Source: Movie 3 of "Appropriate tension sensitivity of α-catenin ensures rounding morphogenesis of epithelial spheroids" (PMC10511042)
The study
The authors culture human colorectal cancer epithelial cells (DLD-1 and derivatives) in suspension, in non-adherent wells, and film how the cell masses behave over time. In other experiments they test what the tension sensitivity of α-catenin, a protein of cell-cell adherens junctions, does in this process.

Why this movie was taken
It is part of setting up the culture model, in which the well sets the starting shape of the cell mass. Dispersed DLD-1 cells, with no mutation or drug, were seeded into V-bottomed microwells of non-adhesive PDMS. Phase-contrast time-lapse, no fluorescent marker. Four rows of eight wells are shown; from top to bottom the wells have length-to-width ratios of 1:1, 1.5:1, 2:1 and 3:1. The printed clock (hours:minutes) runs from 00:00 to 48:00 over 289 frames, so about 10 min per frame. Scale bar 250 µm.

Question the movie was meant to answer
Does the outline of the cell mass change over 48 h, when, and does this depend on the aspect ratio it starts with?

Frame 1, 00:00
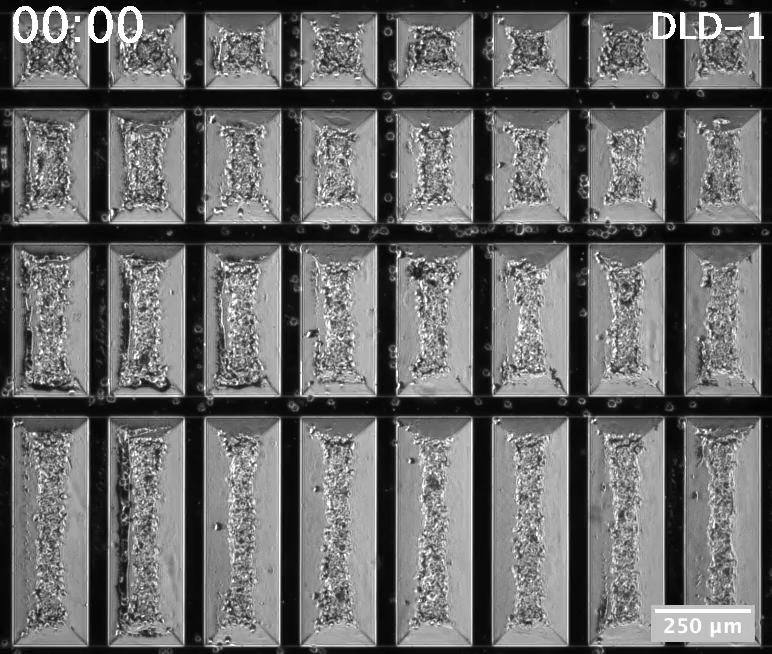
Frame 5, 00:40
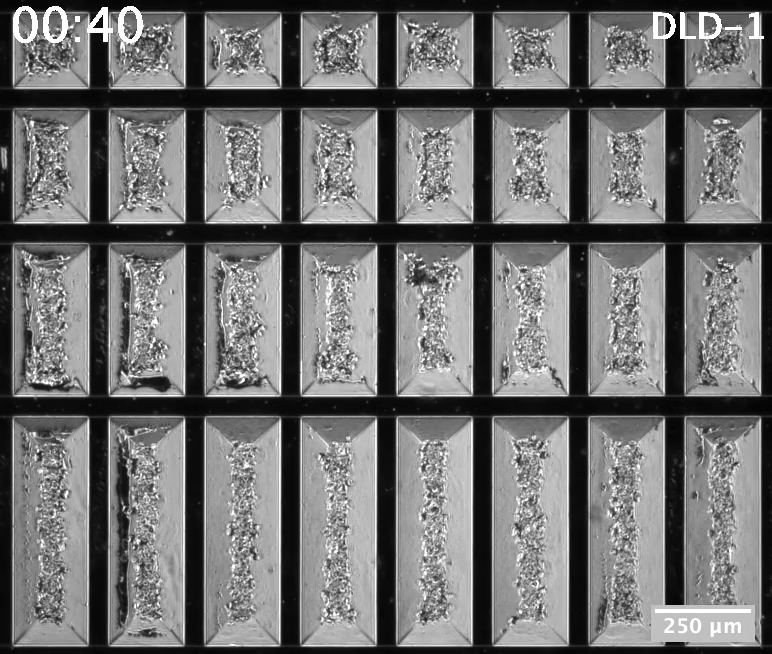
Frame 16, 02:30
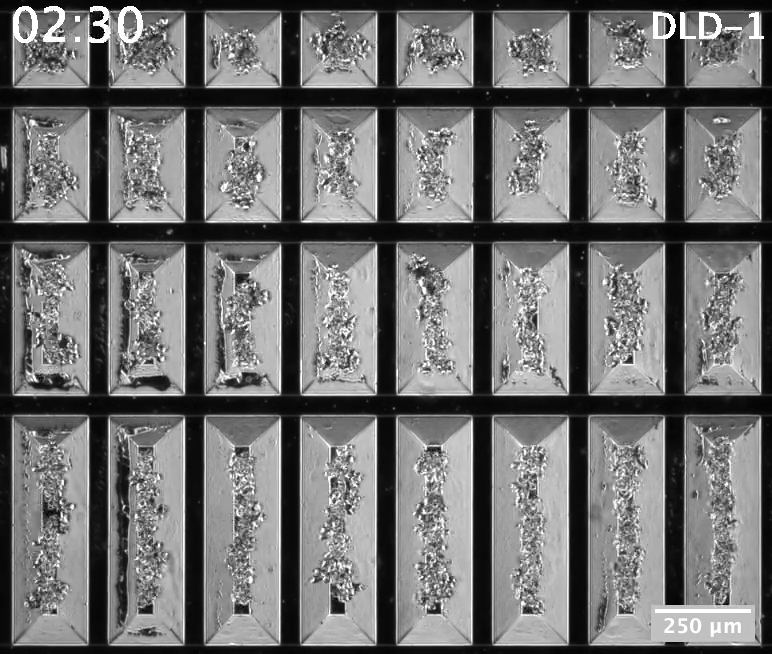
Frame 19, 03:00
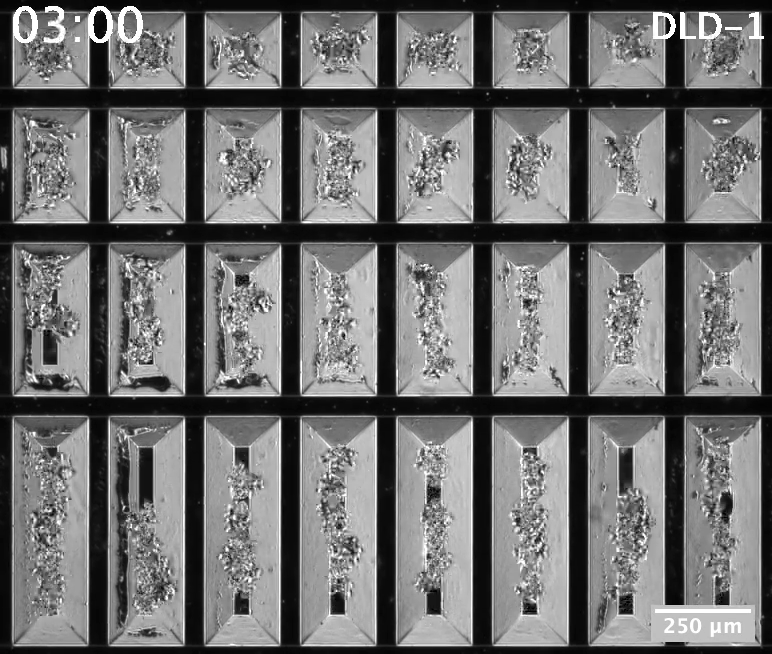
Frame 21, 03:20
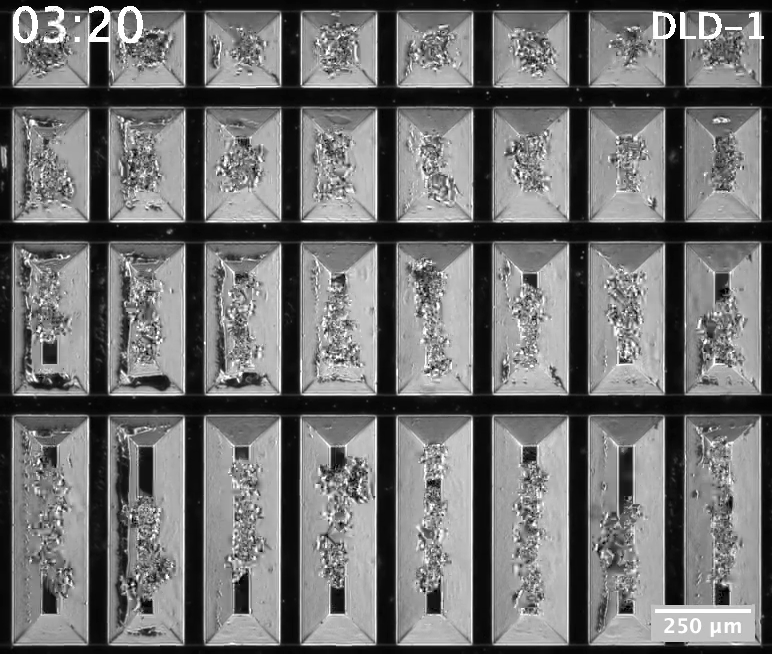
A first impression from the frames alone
Shortening time hardly depends on starting length, so longer strips contract faster in absolute terms. Seen and estimated in the notes: median length-to-width ratios of about 2.2, 3.5 and 6.7 all lose half their excess by about 03:20-04:00, and most masses drop below 1.3 at about 11-13 h. Established: when surface tension pulls in the ends of a viscous strip of fixed width, a longer strip should take longer. A contractile network that shortens at the same fractional rate everywhere has a timescale independent of length. Inference: the early phase may be bulk contraction of a cohesive actomyosin-linked network, with surface-tension rounding dominating only later. The study question is whether timing depends on aspect ratio, so this bears on mechanism as well as outcome. Caveats: abrupt shifts of clumps contribute between 02:30 and 04:00, and gathering may simply start when junctions mature, which would synchronise the rows.

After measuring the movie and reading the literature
Long and short strips ball up together
Strips of gut cancer cells that start at different lengths gather into balls on a similar schedule, as the paper already reports; why they do so is not settled by this film, in which the longest strips shorten in jerks.

Does a longer strip of cells take longer to become a ball? Two tests that would settle the mechanism could not be made: strain along these strips cannot be mapped, because texture changes completely within 10 minutes, and no other opened movie varies strip length.

I measured 24 masses, eight per row, in one movie. Strips starting at about 214, 319 and 509 um lost half of their length change at 3.0, 3.8 and 3.7 h, and 90% at about 6 h in every row. A slowing with length of up to about 40% remains possible. Long strips move faster in micrometres: the quickest half hour took off 46, 69 and 140 um. One claim fails: by length-to-width ratio the shortest row is slowest to halve its excess, since it narrows too. The longest row also starts later.

The early phase is slow and has similar fractional rates in all rows, as an even contraction would predict, but covers little of the shortening. The 3:1 strips then collapse in bursts: the fastest half hour falls at 2.5-5 h in 8 of 8 wells and holds at least a third of the loss in 6 of 8, one inflated by a split mass. Nearly all retraction comes from one end in 4 of 8 of these wells, but in only 1 of 8 and 0 of 8 of the shorter rows. One clear fold is visible. So jerky collapse is shown for the long strips only, and folding as its main cause is inferred.

Elsewhere, strips lacking alpha-catenin (3 of 3), or given cytochalasin D or jasplakinolide (3 of 3 each), keep their length; wild-type strips in blebbistatin collapse in 3 of 3, perhaps later than untreated ones, which I did not time. Adhesion and actin remodelling are needed; myosin II activity is not essential, though a contribution to speed is open. In three blebbistatin-treated 3RE strips displacement is spread along the length, near-linearly in two, whereas two of three L378P strips do not fit.

The paper already states that the time to final circularity was almost constant regardless of aspect ratio, and plots it (Fig. 2C). It explains rounding by bending and fusion (Figs. 7, S9) and shows that blebbistatin does not prevent it (Fig. S4). Not plotted there is length: its 'latent phase' to 4-5 h overlaps a period when these strips lose half their length. Rod tissues of other cells also shorten early (PMC6308197).

My reading (about 50%): a shared clock, then collective collapse and fusion in the long strips. The timing is measured; the clock and the motor are not.

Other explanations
1. Bulk contraction at one fractional rate in all strips (the reader's idea), about 25%, mainly in a myosin II-independent form. For: equal early fractional rates; in 3 blebbistatin-treated 3RE wells, where texture can be followed (match 0.95-0.96, null 0.58-0.62), displacement declines along the whole strip over 12 h, near-linearly in 2 of 3 and with a bump in the third. Against: 2 of 3 L378P wells are non-monotonic and the third steeper near one end; burst-like 3:1 shortening; most shortening follows the early phase. Myosin II as motor: WT strips in 50 uM blebbistatin still collapse in 3 of 3 wells and their published circularity curve matches or exceeds untreated. But myosin II is not shown to be irrelevant: at 4:30 those 3 strips are near full length while untreated WT-rescue strips in another movie are already shorter, and blebbistatin delays the published 3RE circularity rise. In Movie 3 itself texture matching is at its null (0.46-0.57 against 0.48): no test possible.
2. End-driven surface tension at fixed width, about 15%. Similar half-times disfavour it, but the ratio interval reaches 1.44, the 3:1 width barely changes (85 to 78 um by 6 h), and the 3:1 row does start later.
3. Artefact, about 10%. It cannot make the collapse, which is plain by eye, but can shift 1.5:1 timings (ghost, brightness change) and inflate bursts (split or ejected masses).

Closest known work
PMC10511042 (source, opened): same result, timing nearly independent of aspect ratio, by circularity; explained by folding and fusion with little role for myosin II. Left as new: only length and speed numbers from one movie.
PMC6308197 (opened): gingival and periodontal rod microtissues in agarose shorten to about 32% and 50% in 24 h, with significant shortening by 6 h; it cites steep early shortening in other rods (Dean 2007, not opened). Same: fast early rod shortening. Differs: mesenchymal cells, and no comparison of starting lengths in the passages read.
PMC6023212 (not opened, search opening only): automated monitoring of aggregation in microwells.
Five searches gave no paper comparing starting lengths; this is a limited search.

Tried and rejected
Gradient-texture segmentation: unstable. Block matching inside Movie 3 strips: at the level of a 2-h-lag null; the perfect late scores came from empty slot. The same approach works in blebbistatin-treated 3RE and L378P, which serves as positive control. WT in blebbistatin: 0.55-0.61 against null 0.38-0.45, too weak to use. Not run: noise null for bursts, per-well curve fits, end-speed against length, timing of collapse measured per well in the other movies.

